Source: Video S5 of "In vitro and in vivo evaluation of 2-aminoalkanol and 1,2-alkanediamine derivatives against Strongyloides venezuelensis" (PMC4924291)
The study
The authors synthesise sphingosine-related aminoalcohols and diamines and test them on cultured infective third-stage larvae (L3) of the parasitic nematode S. venezuelensis, on mouse macrophages for toxicity, and in infected mice.

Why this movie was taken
It is part of the larval motility record for aminoalcohol 6 (2-(butylamino)hexadecan-1-ol), here after 48 h of exposure; companion videos cover 24 and 72 h. About 100 larvae per well were kept in water at 28 °C; concentrations tested in the study were 1, 10, 35, 70 and 350 µM. Larvae were filmed through an inverted light microscope with a video camera after 2 min of stimulation with direct natural light. There is no fluorescent marker; the thin curved bodies are larvae. The file appears to be edited from successive labelled clips: the first frame is labelled "Untreated", the last "350 µM Aminoalcohol 6"; which concentrations come between is not certain. Fades and captions are editing. Frame interval and scale are not stated.

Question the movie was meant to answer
How do the larvae move in each labelled condition at 48 h, and does motility differ between conditions?

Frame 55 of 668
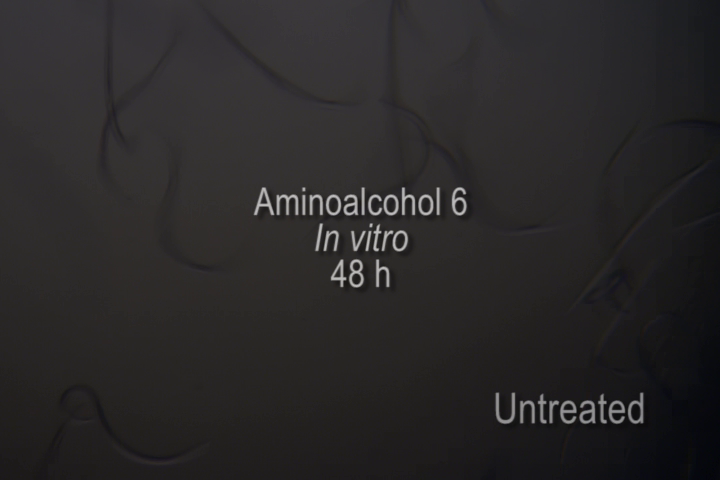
These are infective third-stage larvae of *Strongyloides venezuelensis*, the skin-penetrating stage, which does not feed and lives on stored reserves. As in other nematodes, each larva is a pressurised tube: a tough, flexible cuticle encloses longitudinal muscle working against internal fluid pressure. Motor neurons excite muscle on one side while the opposite side relaxes, and the alternating bends travel along the body as a swimming wave. Sustained movement therefore needs working nerves, muscle, membranes and energy supply, which makes motility a useful but indirect readout of viability; a still larva may be resting, paralysed or dead.

Aminoalcohol 6 is a sphingosine-like amphiphile with a long alkyl chain and a polar amine-alcohol end. It could plausibly disturb membranes or sphingolipid metabolism, but this movie tests only the outcome: whether larvae still move after 48 h, when prompted by light.

The untreated larvae set the baseline. Their slender bodies hold varied postures, from shallow arcs to S-bends, and one makes a tight loop near its end, so the body wall is still flexible. Such mixed curvature fits larvae caught at different phases of undulation, but a single faded-in frame cannot show movement; the following frames must establish that.

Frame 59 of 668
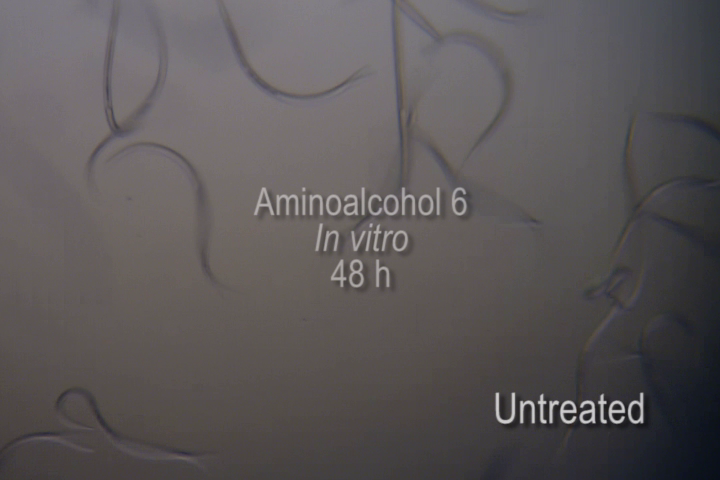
The untreated larvae are swimming: their body-wall muscles rebend them within four frames, which supplies the movement the first frame could not show. The larva left of the caption goes from a shallow S to a strongly arched front or rear half, and its upper neighbour deepens from a gentle slope into a bowl-like curve. Near the top centre, another body sweeps into a wide arc. Drift in the water would carry larvae along together with their shapes little changed; here each changes curvature in its own way, so the bending is most likely active.

Neuromuscular control, muscle and energy reserves are therefore still working after 48 h in water. Not every region moves equally: the looped larva near the lower edge keeps its loop while its free end flattens, suggesting bending that varies along the body. The small folded form at the right edge changes less. Stroke rate cannot be calculated without a frame interval.

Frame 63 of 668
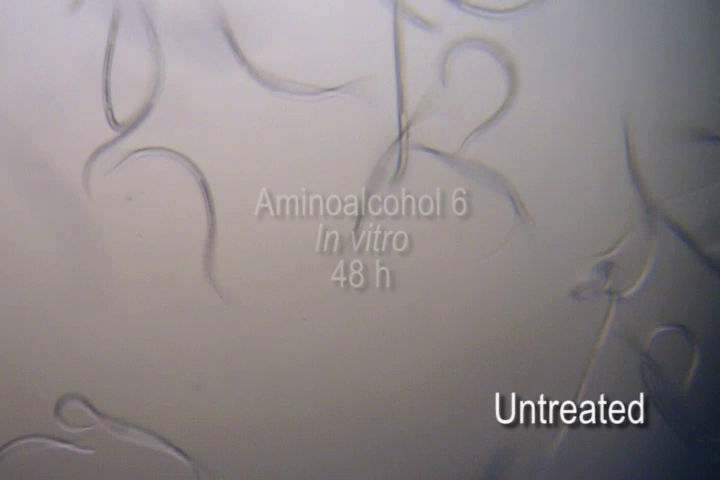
The untreated larvae are still undulating, each bending on its own schedule. The larva near the top centre curls its arc into a hook, while its bowl-shaped neighbour to the left flattens. Among the crowded larvae at the right, one long body loses its S-bend and straightens as the one beside it forms a clear hook. Bodies curling and straightening at once fit separate motor circuits driving each larva's muscle, and argue against a shared current.

The folded form at the right, which I described as changing less, now spreads its folds, so it is not fixed. The vertical body at the top centre stays almost straight along most of its length, so activity still differs between larvae or along a body.

Nearly all this change comes in one step, after which every larva holds its shape together. That is probably repeated video frames, with blended outlines, rather than a synchronised pause.

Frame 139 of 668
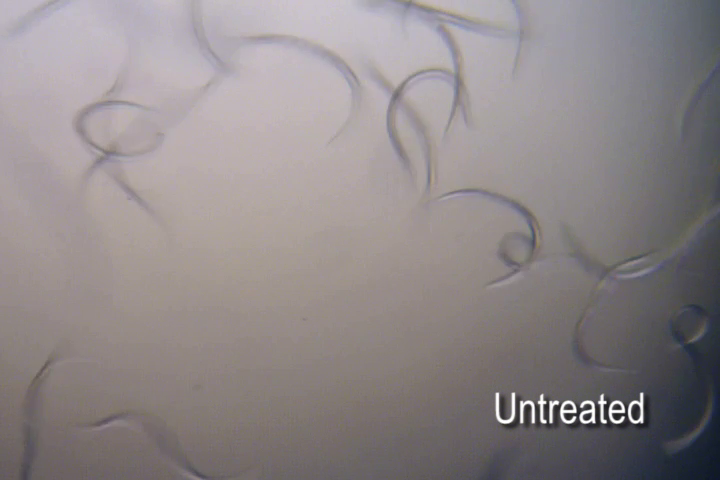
The untreated larvae keep swimming and can reverse their bends, as expected when muscle on opposite sides of the body takes turns contracting. The larva right of centre, followed as well as the gaps allow, alternates between dome-like and bowl-like curves while working toward the tangled larvae at the right. Such alternation with net travel suggests propulsion rather than twitching, though drift could add to the displacement.

The lower-left larva opens the loop I described as kept; it becomes a shallow bowl with a hooked end, straightens, arches, then takes an S-bend. The loop was therefore a passing posture, not a fixed kink. The folded form at the right stays compact longer before a rounded coil appears there, but overlap makes it unclear which larva forms it.

The control's neuromuscular system thus sustains whole-body bending over many frames, the benchmark for treated larvae. Larvae leaving the focal plane blur, so fading outlines here do not mean damage.

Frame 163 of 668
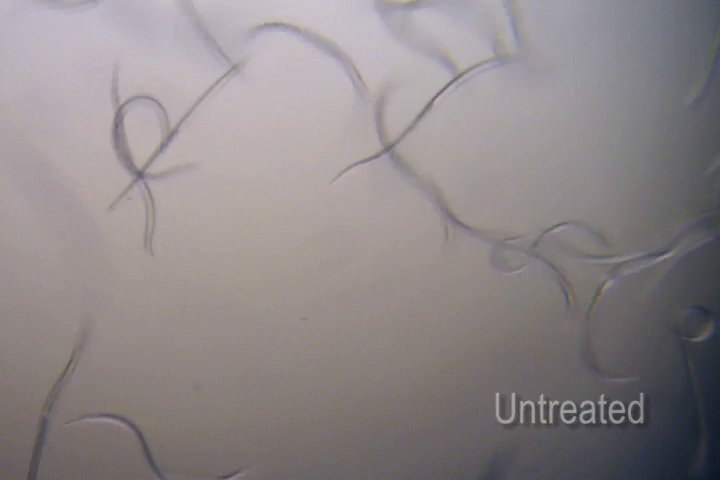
The untreated larvae keep swimming as their label starts to fade, and two of them show that one body region can hold a tight curl while the rest keeps bending. The larva right of centre keeps a small coil near one end as its free part swings from a dome through a nearly upright posture into a bowl-like hook; the coil then blurs among overlapping neighbours. At the right edge, a similar coil persists while the attached length changes from curved to almost straight. Muscle along one side is probably staying contracted locally while segments farther along alternate, although wrapping around a neighbour could also hold the centre-right coil.

Elsewhere, the upper-centre larva relaxes its arc into a shallow S and arches again, and the lower-left larva goes from an S-bend to a dome. With no sign of slowing, the control sets a clear standard: persistent curling alone in a treated larva need not mean paralysis, whereas loss of bending along the whole body would be more telling.

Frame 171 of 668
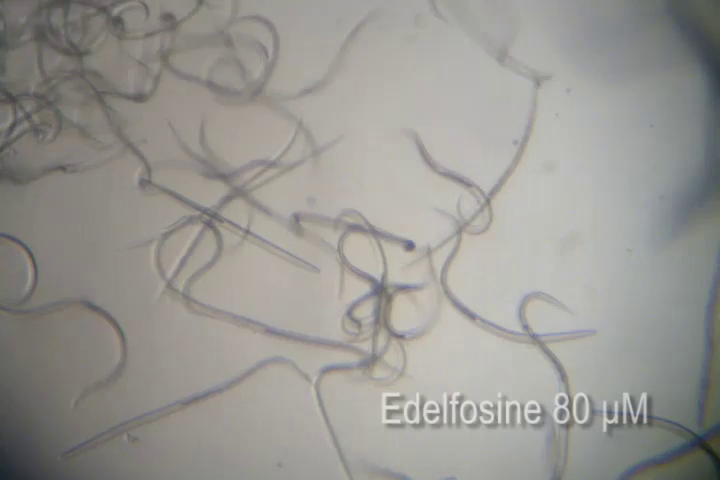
The untreated larvae are still bending their whole bodies as their clip fades out: in the upper left, a loop opens into nearly parallel arcs, and at the upper centre a nearly straight body becomes a deep bowl.

The next larvae are a separate group, exposed to 80 µM edelfosine, a synthetic ether phospholipid that is probably the reference drug here. In tumour cells it gathers in cholesterol-rich membrane domains, reorganises them and also acts on mitochondria [PMC8161315], so it could impair nerve, muscle or energy supply in these worms, although this movie cannot show how.

Their outlines remain intact, so the larvae have not visibly disintegrated. Some lie straight, others hold smooth S-bends and hooks, and many tangle at the upper left. The angled form near the bottom is probably two larvae: a long one tapers toward the point of the angle, where a second, sharply bent body comes out of the central tangle. Straight, stiff-looking bodies could mean paralysis or death, but a living larva can pass through the same shape, and crossings like this one can mimic kinks. One frame cannot separate these; persistence of these postures will be the test.

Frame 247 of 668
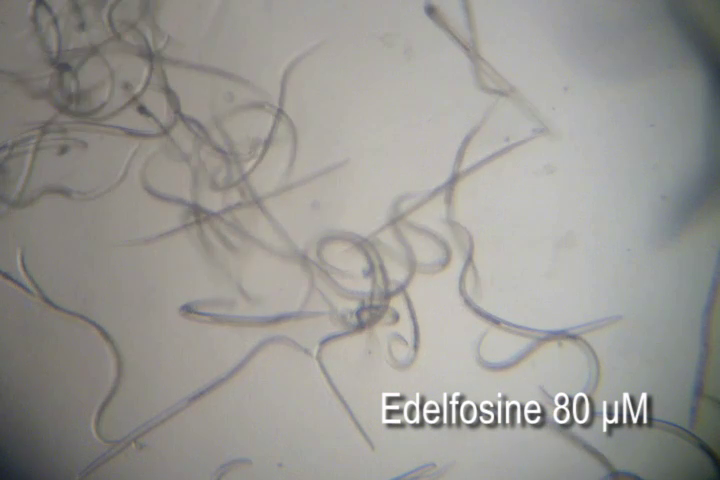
Edelfosine at 80 µM has not abolished movement: many larvae still drive active bends, while a few bodies barely bend. The larva at the left edge loses its terminal hook, straightens into a slope and forms a new S-bend. In the central tangle, loops open, tighten and re-form, so nerve, muscle and energy supply still work in these animals.

At the bottom, by contrast, the long tapering larva keeps its shape throughout. The short straight limb that meets its tip pivots by roughly 15 degrees without bending; it belongs to a body running into the tangle, so moving neighbours probably swing it. A straight body left of the tangle also tilts while staying straight. These persistent shapes now favour paralysis or death over a passing posture, though quiescence remains possible.

Right of centre, a long body reaching up from the tangle changes between gently bowed and straight, so it cannot be counted as rigid, although pulling by the larvae crossing it could flex it. Beside it, one end loops and uncoils while the attached length keeps nearly the same curve, suggesting uneven activity along the body, unless two larvae overlap there. The response therefore looks mixed, perhaps because larvae differ in drug uptake or tolerance.

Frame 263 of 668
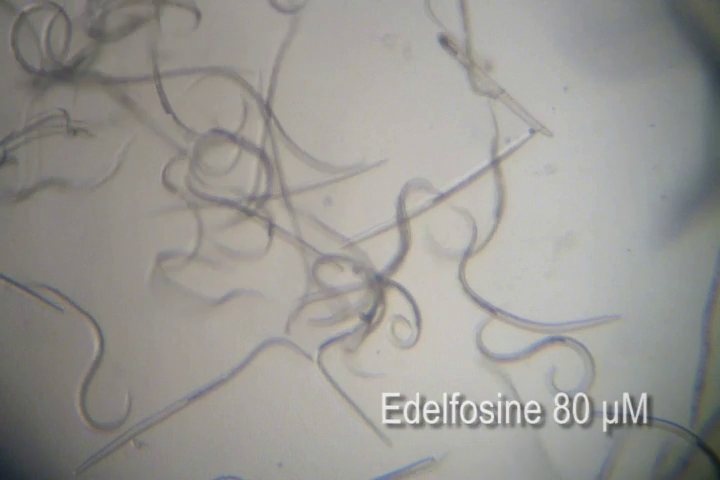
The edelfosine-exposed larvae remain split between active benders and nearly rigid bodies, so the drug has left working neuromuscular control in many animals after 48 h. The left-edge larva keeps its S-bend but curls its lower end into a hook, and in the central tangle a hairpin-shaped body opens before blurring out of focus. Because neighbours change curvature in different ways, muscle rather than a shared current probably drives these bends.

The long larva near the bottom again keeps its shape, while the short straight limb at its tip pivots farther without bending. The straight body beside the tangle shifts and flattens its tilt without bending, as if pushed by moving neighbours. Their continued stiffness strengthens paralysis or death over a passing posture, without separating the two. The long body right of centre lies straight here, but it was bowed shortly before, so its straightness now is weaker evidence; it may be resting, or drawn taut by the larvae at either end.

The pair of curves right of the tangle now looks like two larvae, one arched and one curling its end, so my suggestion of uneven activity along a single body is weakened.

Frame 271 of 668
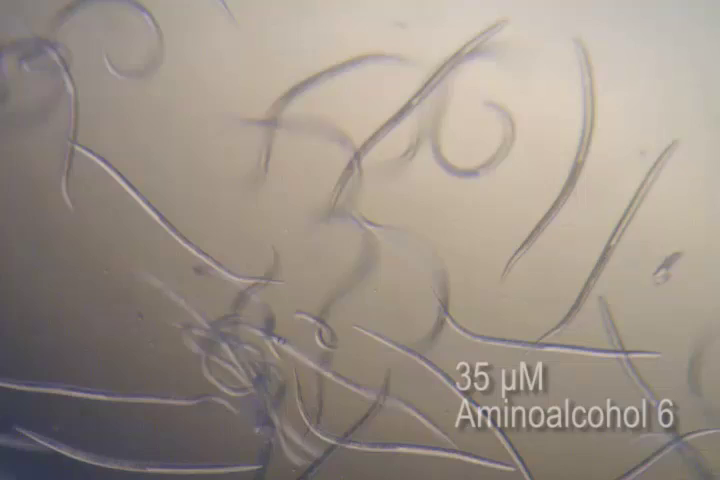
The edelfosine group ends as a mixed population. In the central tangle, larvae still tighten one loop into a rounder ring and rearrange their hooks, while the long larva near the bottom and the straight body right of centre keep their shapes. Edelfosine has therefore not stopped all neuromuscular activity at this dose.

A separate group now appears, exposed to 35 µM aminoalcohol 6. Many of these larvae lie extended, straight or gently bowed, with fewer of the deep S-bends seen in the controls. Muscle along their two sides may no longer be contracting in alternation, whether because nerves, muscle or energy supply have failed. However, one larva holds an open C-curve, another curls at the upper left, and several remain tangled, so the posture is not uniform.

Their tapered outlines look continuous, with no gross rupture, but intact cuticle can outlast paralysis or death. Extended larvae could also be resting or between strokes; whether they rebend in later frames will decide.

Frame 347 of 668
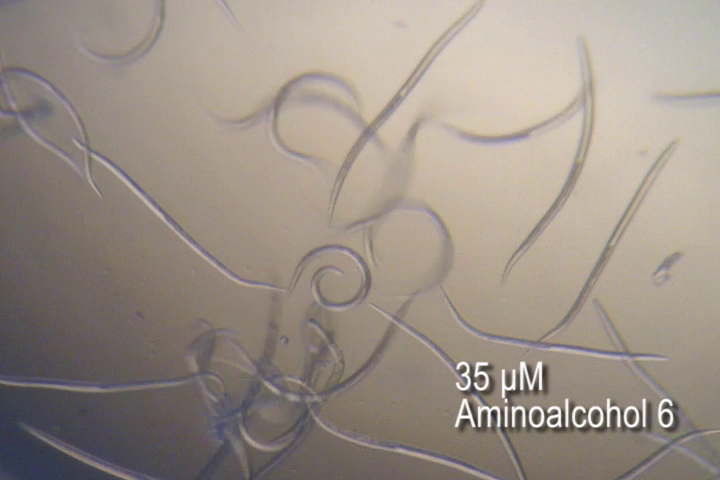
The larvae exposed to 35 µM aminoalcohol 6 divide into vigorous benders and motionless bodies, so this dose has not abolished movement at 48 h. The open C-curve was a passing posture: that larva, as far as crossings allow it to be followed, becomes an arch, then a bowl, and later a shallow curve. In the centre another larva winds from a broad arc into a tight spiral, probably by sustained contraction along one side. These animals still have working nerves, muscle and energy supply.

The two extended larvae at the right and the long one reaching from the upper left to the centre keep the same shape and place throughout. The straight upper-centre body shifts but barely bends, probably nudged by active neighbours. Their persistence favours paralysis or death over a pause between strokes, though quiescence remains possible.

The still larvae lie mostly in sharp focus while many active ones blur, probably because immobile bodies settle on the well floor; counting only sharp larvae would therefore overstate the drug's effect.

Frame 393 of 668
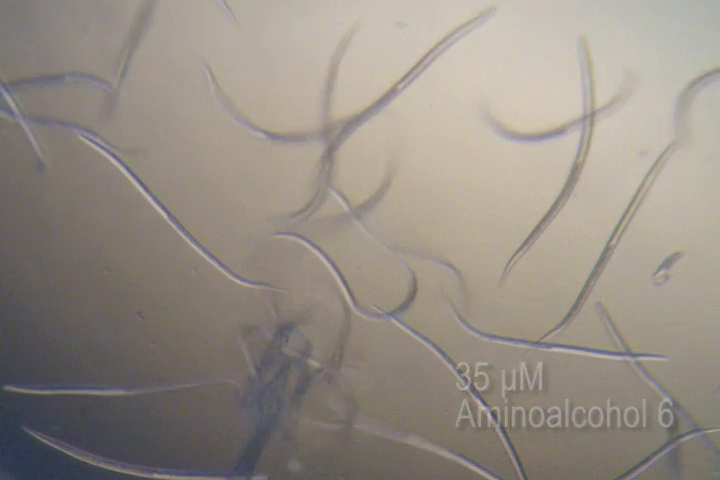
At 35 µM aminoalcohol 6, the active larvae can still release strong contractions as well as make them. The spiral larva winds further until its coils form a compact ring, then unwinds into a broad hook as the clip begins to fade. Muscle on its inner side probably stayed shortened during the coil and then relaxed, so this was not a permanent, rigid paralysis. At the upper right, a blurred larva alternates between bowl and arch, and larvae in the lower tangle form and lose rings, so nerves, muscle and energy supply still support repeated bending in these animals.

The two extended larvae at the right and the long body reaching toward the centre again keep their shapes, strengthening paralysis or death without separating the two. The upper-centre body is less certain than I suggested: its lower part bows slightly as well as shifting, which could be weak muscle activity or pushing by the larvae crossing it. This dose therefore leaves a mixed population at 48 h.

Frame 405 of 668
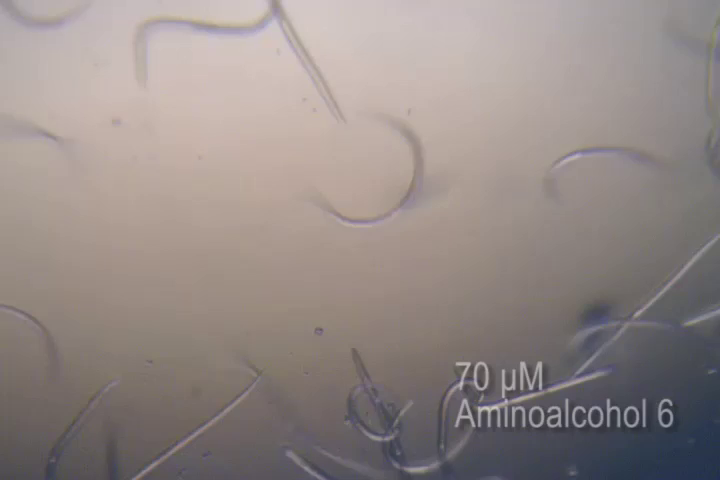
The larvae at 35 µM aminoalcohol 6 keep bending while their clip fades, so the mixed response holds to its last frames. Above the central tangle, one larva flattens its bowl-like curve and rebends into a dome, a full reversal that fits muscle on opposite sides taking turns. At the left, another flicks its downturned tip upward while the long body it touches keeps its shape. Since both had the same 48 h exposure, larvae probably differ in uptake, tolerance or reserves.

A separate group now appears, exposed to 70 µM. Its larvae do not share one posture: a central body holds a deep C, one near the top bends sharply near one end, and loops crowd the lower tangle, while several others lie straight. Their outlines look continuous, without gross rupture. The curves could be strokes in progress or fixed contractions, and the straight bodies resting, paralysed or dead; later frames must show which larvae rebend.

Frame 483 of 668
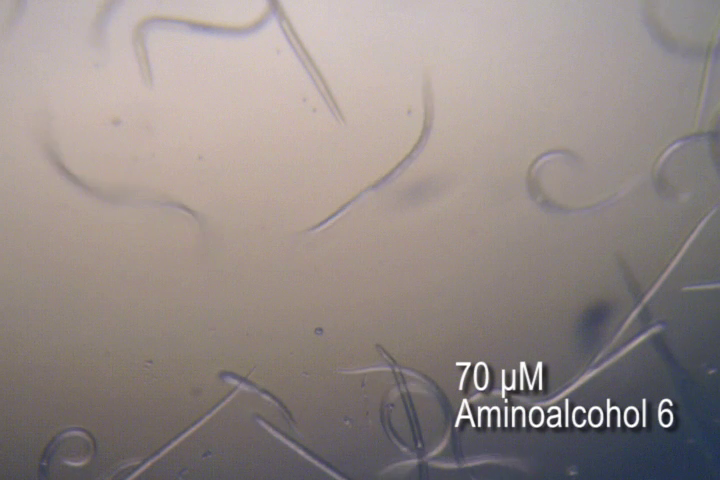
At 70 µM aminoalcohol 6, many larvae still bend actively after 48 h, so this dose has not abolished neuromuscular function either. The central larva's deep C was a stroke: it opens into an S, then its lower half alternately bows and straightens while its upper half stays gently curved, suggesting that muscle activity is uneven along the body. At the lower left, a nearly straight larva winds into a tight curl and holds it, probably through sustained contraction along one side. Beside the crossed bodies at the right, another appears to close into a ring and then extend, though overlap makes its identity uncertain.

By contrast, the sharply bent body at the top, its straight neighbour and the straight lower-left body barely change, favouring paralysis or death without excluding quiescence. One of the long right-hand bodies pivots while staying mostly straight, probably pushed by the larvae crossing it. The response is again mixed, with no obvious further loss of movement compared with 35 µM.

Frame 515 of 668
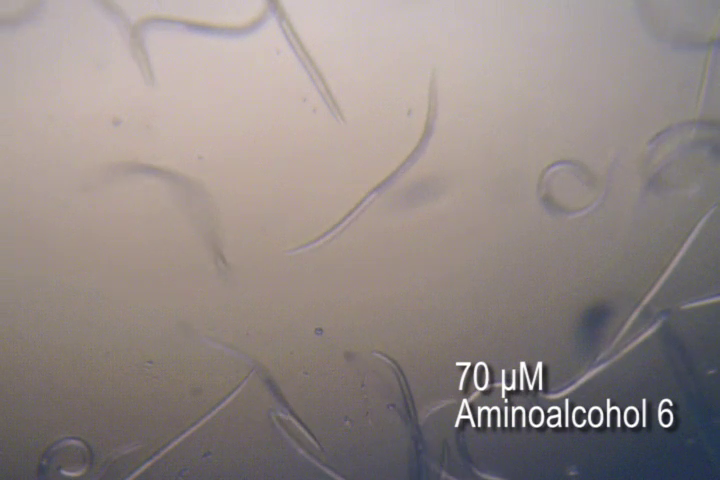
Larvae at 70 µM keep swimming, and the one at the left gives the clearest evidence that coordinated bending survives this dose. Its body passes from a shallow S to a dome and reverses into a bowl, then repeats the whole cycle through S-shapes and ends in a third dome, with successive domes about 13 frames apart, while staying in much the same area. Such regular reversals fit muscle on opposite sides taking turns, so its motor circuits and energy supply still work, although the strokes bring little net travel here.

Other larvae move differently. One folded over the tip of the straight lower-left body opens its hairpin and extends its free end, while the right-hand hooked larva tightens its curl almost into a ring. In the central larva, the upper half now straightens and bends again too, so activity is not confined to its lower half.

The lower-left curl persists, probably through sustained contraction. The sharply bent top body, its straight neighbour and the straight lower-left larva remain unbent by their own effort, strengthening paralysis or death without proving either.

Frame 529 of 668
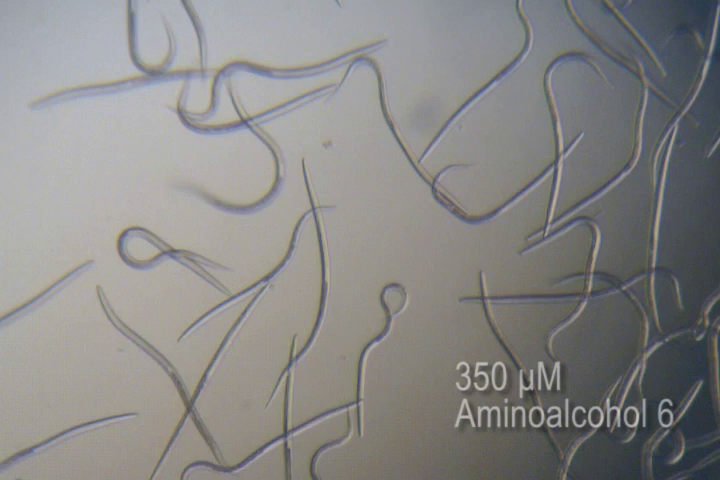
Larvae at 70 µM keep bending until their clip fades out. The right-hand larva releases its near-ring, opening into a C and then a hook with a gently curved free end, so the muscle that closed the curl could still relax. The left larva flattens its dome into a shallow S and arches again, while the lower-left curl and the straight bodies hold their shapes. The response at this dose therefore stays mixed.

A separate group now appears, exposed to 350 µM, the highest concentration tested. Its larvae are not uniformly straight: one crosses over itself in a loop, another ends in a small ring, and others hold hooks or S-bends. These could be strokes in progress, or bends left fixed by lasting contraction or death. Most bodies lie in sharp focus, as expected if they have stopped swimming and settled, though focal depth could also explain this. Their outlines look continuous, without gross rupture. Whether these loops and hooks change will separate active larvae from still ones.

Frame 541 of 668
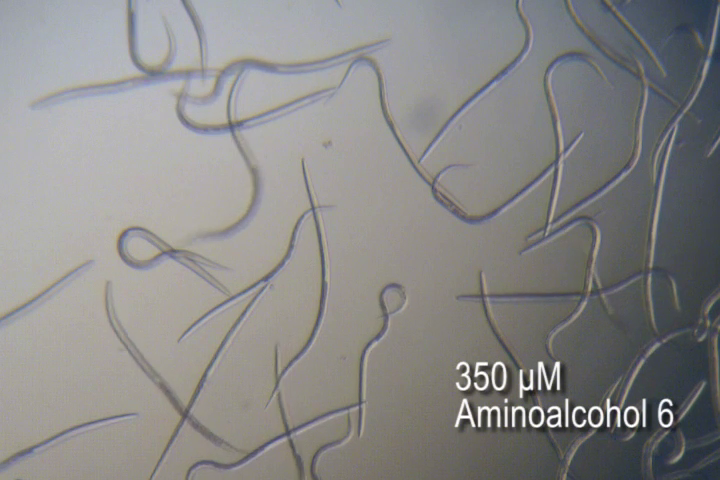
At 350 µM aminoalcohol 6, a few larvae still bend after 48 h, so even the highest dose has not abolished all neuromuscular activity, but most larvae in view stay still. The larva hanging below the upper-left tangle opens its deep hook into a loose S, and one at the lower left changes from a shallow S to a bowl. Shape change of this kind fits muscle activity better than drift. On the right, an arched larva moves its blurred tip, then abruptly loses its arch and fades to a faint piece, probably swimming out of focus.

The crossed loop, the small terminal ring and most hooks and straight bodies hold their shapes. Curved yet still, they may be fixed by lasting contraction or death, though this interval is too short to exclude rest. A straight body at the bottom tilts without bending, so it may be moved passively. Still larvae seem more numerous than at 70 µM, but longer viewing must test that.

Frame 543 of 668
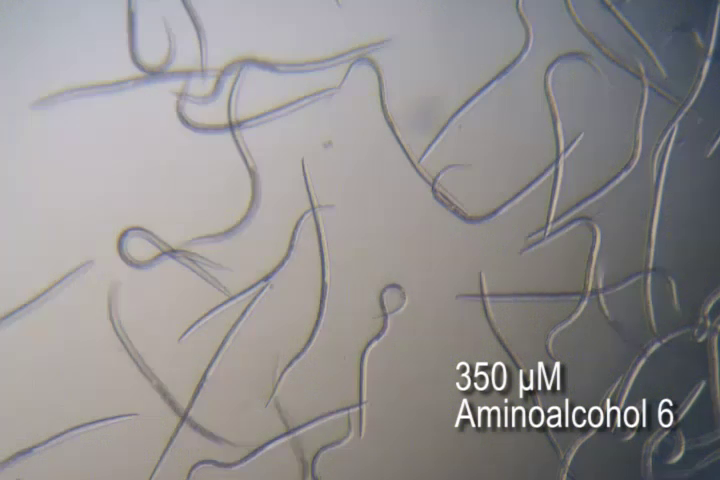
At 350 µM, most larvae remain still over these two frames, while small movements persist in a few, so neuromuscular activity is probably sparse rather than absent. The lower-left larva keeps its bowl but bends one end more steeply upward, a local shape change that fits muscle shortening on one side better than drift. Behind the hooked larva at the right, a faint, partly out-of-focus body goes from nearly straight to slightly curved, perhaps another weak bend.

The straight body at the bottom, which I thought might be moved passively, now seems to bow slightly as its upper part blurs. Some muscle activity is therefore possible, although tilting out of focus could produce the same appearance.

The crossed loop, the terminal ring and the sharply focused hooks do not change. So short an interval cannot separate lasting contraction, paralysis or death from rest, and adds little to the comparison with 70 µM.

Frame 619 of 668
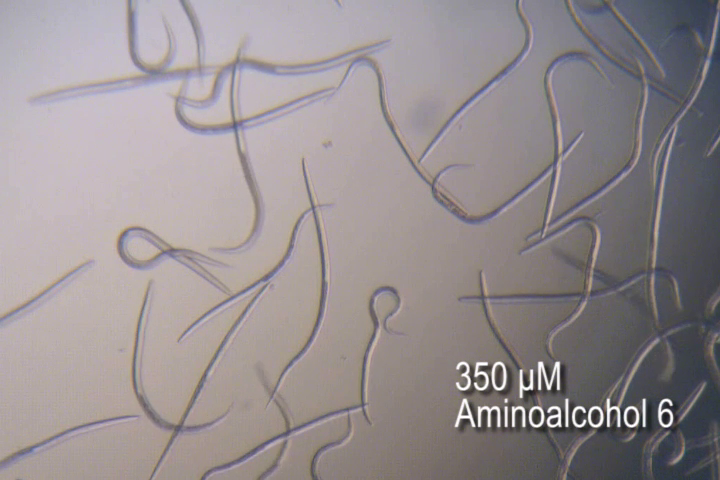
At 350 µM aminoalcohol 6, a minority of larvae keep contracting and relaxing body-wall muscle while most remain still, so nerve, muscle and energy supply survive in at least some animals. The larva hanging from the upper-left tangle rounds its loose S into a deep C, then straightens its upper part and keeps a lower hook. The lower-left larva curls into a C before its upper limb straightens into a J, which then changes little. Both mainly deepen and relax a bend on one side, and slowly: neither completes a dome-to-bowl cycle here, although control and 70 µM larvae fit several into a similar stretch.

The partly blurred body at the bottom goes further. It arches, straightens, then curves its upper end the opposite way, so muscle on both sides still takes turns. The faint body behind the right-hand hooked larva also curves and straightens repeatedly. The terminal ring opens into a hook with an outturned tip, so it was not a fixed contraction.

The crossed loop, the central bodies and most hooks hold their shapes, strengthening paralysis or death over brief rest.

